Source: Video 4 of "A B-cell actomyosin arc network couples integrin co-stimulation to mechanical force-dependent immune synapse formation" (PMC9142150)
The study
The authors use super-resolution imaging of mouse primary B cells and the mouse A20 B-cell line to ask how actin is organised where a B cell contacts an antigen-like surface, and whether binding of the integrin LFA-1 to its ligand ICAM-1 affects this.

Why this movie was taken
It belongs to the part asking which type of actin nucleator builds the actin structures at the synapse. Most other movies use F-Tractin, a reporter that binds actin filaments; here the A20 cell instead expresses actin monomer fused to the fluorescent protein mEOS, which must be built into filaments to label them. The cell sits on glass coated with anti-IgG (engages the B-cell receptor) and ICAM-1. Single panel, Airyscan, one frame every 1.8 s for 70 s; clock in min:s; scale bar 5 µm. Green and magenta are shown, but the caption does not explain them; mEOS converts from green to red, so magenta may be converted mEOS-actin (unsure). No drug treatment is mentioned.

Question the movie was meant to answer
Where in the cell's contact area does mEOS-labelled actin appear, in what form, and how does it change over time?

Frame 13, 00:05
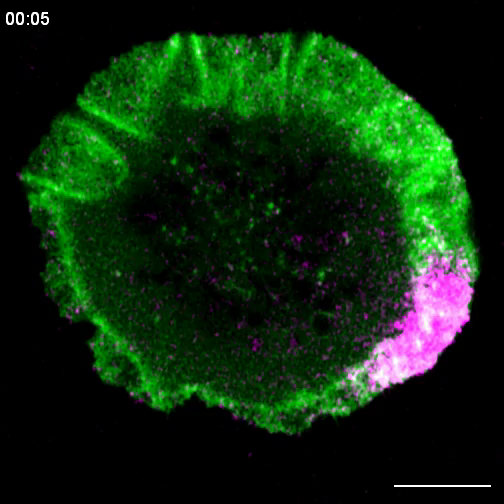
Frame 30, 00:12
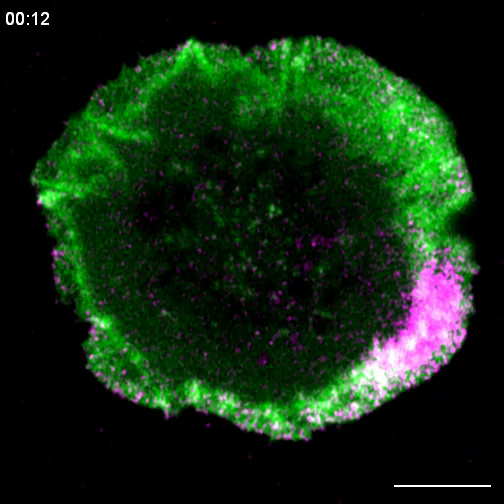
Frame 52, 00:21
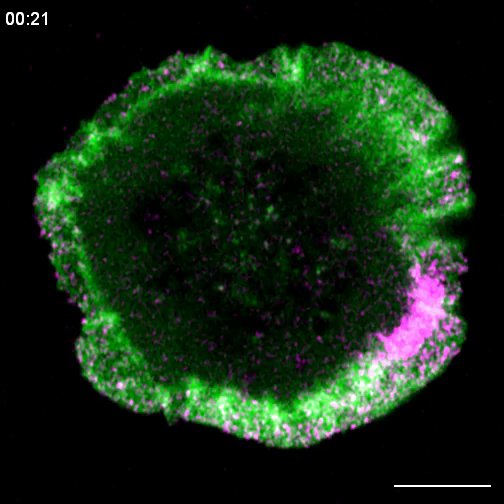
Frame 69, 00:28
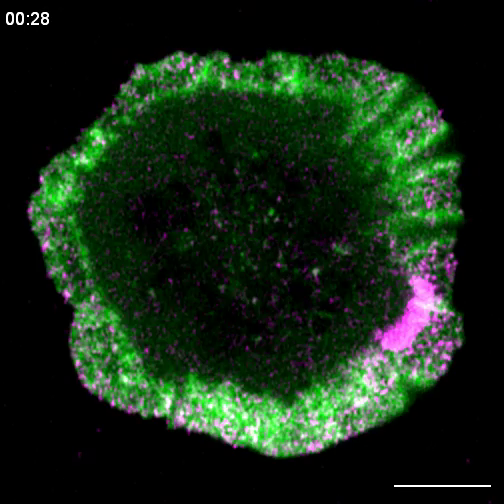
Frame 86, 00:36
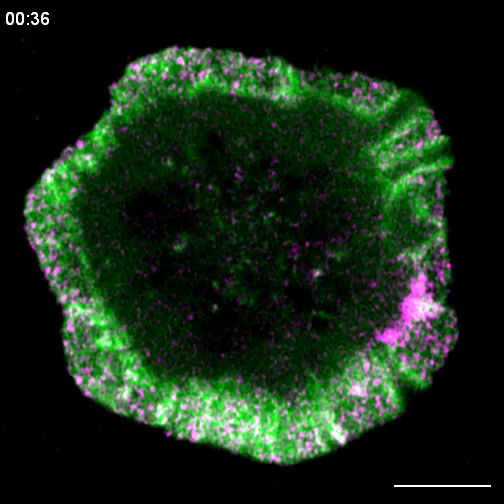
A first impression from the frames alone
Loss and rebuilding of the outer actin band appear to travel round the cell in one direction. Seen: the earlier notes treat thinning and refilling as scattered local events, but in order they form a sequence. The band thins on the far flank by about 00:05, on the stretch opposite the patch at 00:10-00:21, in the folded sector at 00:23-00:36, at the notch and patch at 00:36-00:45, just beyond the patch at 00:46-00:54, and along the initially jagged margin at 00:57-01:08. Rebuilding runs the same way: the jagged margin broadens first (00:09-00:21), then the far flank (to about 00:30), the opposite stretch (00:34-00:45), and finally the notch and patch sectors (00:55-01:04). The initially jagged margin therefore goes narrow, broad, narrow. By eye this is most of one turn in about a minute, or of order 1 µm/s along the rim, not counting time lost at the conversion pulse. Known: lateral waves of WAVE/Arp2/3 activity and protrusion occur in other cells. Inference: a circulating assembly/disassembly wave would keep contact area nearly constant while every local edge changes, and could let the synapse probe antigen sector by sector. Only about one cycle is seen, so coincidence is possible.

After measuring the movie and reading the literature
One actin wave circles a B cell's rim
In one of nine cells measured, a mouse B-cell-line cell pressed on an antigen-like surface, a single broad swelling of the outer actin band runs clockwise most of the way round the rim in about a minute, while the cell's middle stays put and its contact area hardly changes.

What is missing comes first. This is one cell and less than one turn; there is no unconverted mEOS-actin movie, second cycle, nucleator marker or inhibitor to test it with. The wave does not repeat: 1 of 9 cells measured, and 1 of 3 A20 cells, shows it.

In that cell it is clear. The outer band of actin in a B-cell synapse is usually described along a radius: filaments form at the edge and flow inward. Unwrapped by angle, this cell also has one broad sector where the edge is extended and the band wide, facing a thin sector. The pair moves clockwise on screen. Over 65 s after photoconversion the crest travels 299 degrees for edge position, 311 for width and 278 for brightness, with no backward step in 36. At 10.9 um radius that is about 0.9 um/s.

Some measurements speak against a perfect wave. Shuffled sectors often match the net rotation, though rarely its steadiness (P up to 0.010). Two of twelve sectors thin out of turn. The one-crest pattern holds only 41-58% of the variance, and the two-crest part of the width drifts backwards. The one-way-power test also gave low P for brightness in two calm cells.

The cell is not turning or sliding: its centre moves less than 0.2 um without detectable rotation, and contact area varies by 0.3%. Actin is not carried round: the converted patch fades near where it was made. Brightness peaks about 11 s before the edge is most extended, from which I infer, without a test, that assembly drives the advance.

The laser did not obviously start it: the band already moved the same way before the pulse, but that baseline is 3.6 s and slower. The jump suggests 6-10 s passed at the pulse. The waving cell differs from the calm A20 cells in label and illumination, so either could be permissive. One primary cell on a bilayer gives a late, irregular hint.

The passages and figures read in the source paper use the movie only to note unlabelled arcs, and plot only radial flow. The nearest paper opened, a review, shows lateral edge waves are long known in other cells; outward actin waves are described in T-cell synapses. What is left as new is a single B-cell example.

Observation confirmed; interpretation partly supported; a new case of a known kind.

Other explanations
1. Chance ordering of independent local collapses and refills (about 8-10%). Against: 0 backward steps in 36; rotation plus linearity P up to 0.010. For: less than one cycle, one cell, net rotation alone not significant, one-way-power P not specific.

2. Wave started or altered by the photoconversion laser (about 15-20%; compatible with a real wave). Against: the band was already asymmetric and advancing clockwise in three earlier exposures. For: that baseline is 3.6 s and slower, and the two A20 cells not converted are calm.

3. Effect of mEOS-actin expression or of missing arcs (cannot be excluded as a permissive cause, about 25%). The cell's bare ring resembles mDia1-knockdown A20 stills in Figure 2F. The authors say arcs are merely unlabelled. Both calm A20 cells express F-Tractin.

4. Whole-cell drift, rotation, focus or bleaching (<3%). Centre stationary, area CV 0.28%, mean green nearly constant.

5. Converted actin carried round the rim (<2%). Patch stays at 20-29 deg.

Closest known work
NEAREST OPENED: PMC10332813 (opened; actin-wave review). Protrusions and retractions travel laterally along the edge in several cell types, citing Döbereiner 2006, Machacek & Danuser 2006, keratocytes, Dictyostelium and Xenopus fibroblasts; border protrusions moving along the periphery of Dictyostelium and keratinocytes date from the 1990s. Same: lateral edge waves. Left as new: one example in a B-cell synapse, single crest, about 0.9 um/s, near-constant area. The passages read mention no B cells.

Döbereiner 2006 (PRL, not opened): from memory it includes T cells and slower waves (about 0.1 um/s); a lead that could narrow the novelty further.

PMC12936205 (opened): actin waves in the T-cell synapse moving microclusters outward. Differs: flow of about 40 nm/s outward, not round the rim.

PMC10715734 (opened): B-cell spreading, contraction and centripetal foci from lamellipodial actin. Differs: radial; no lateral wave in the passages read.

PMC3080874 (opened): model and dorsal ruffles; cites the same edge-wave papers.

PMC5762918 (abstract opening only): ultrafast cortical waves in immune cells. PMC7380942 (abstract opening only): Rho/Rac waves in migrating cells.

No rim-circling lamellipodial wave in a B-cell synapse turned up in 10 searches of open literature; not proof of absence.

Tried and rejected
Net n=1 rotation as sole test: rejected, shuffles match it in 25-65% of cases. First patch tracking with a low threshold followed diffuse magenta background and gave a false drift to 180 deg; a higher threshold fixed it. Modes n=2 and n=3 gave no consistent direction across the three signals; n=2 of width ran backwards. Slow n=1 edge drifts in Videos 1A, 1B, 2A, 2B, 5A, 5B and 6 rejected: edge one-way power non-significant. One-way brightness signals in Video 5A (P=0.024) and 2B (P=0.01) come without n=1 rotation and with little modulation, but show that this P alone is weak evidence. The Video 8B late-window drift kept only as a hint, being chosen afterwards.

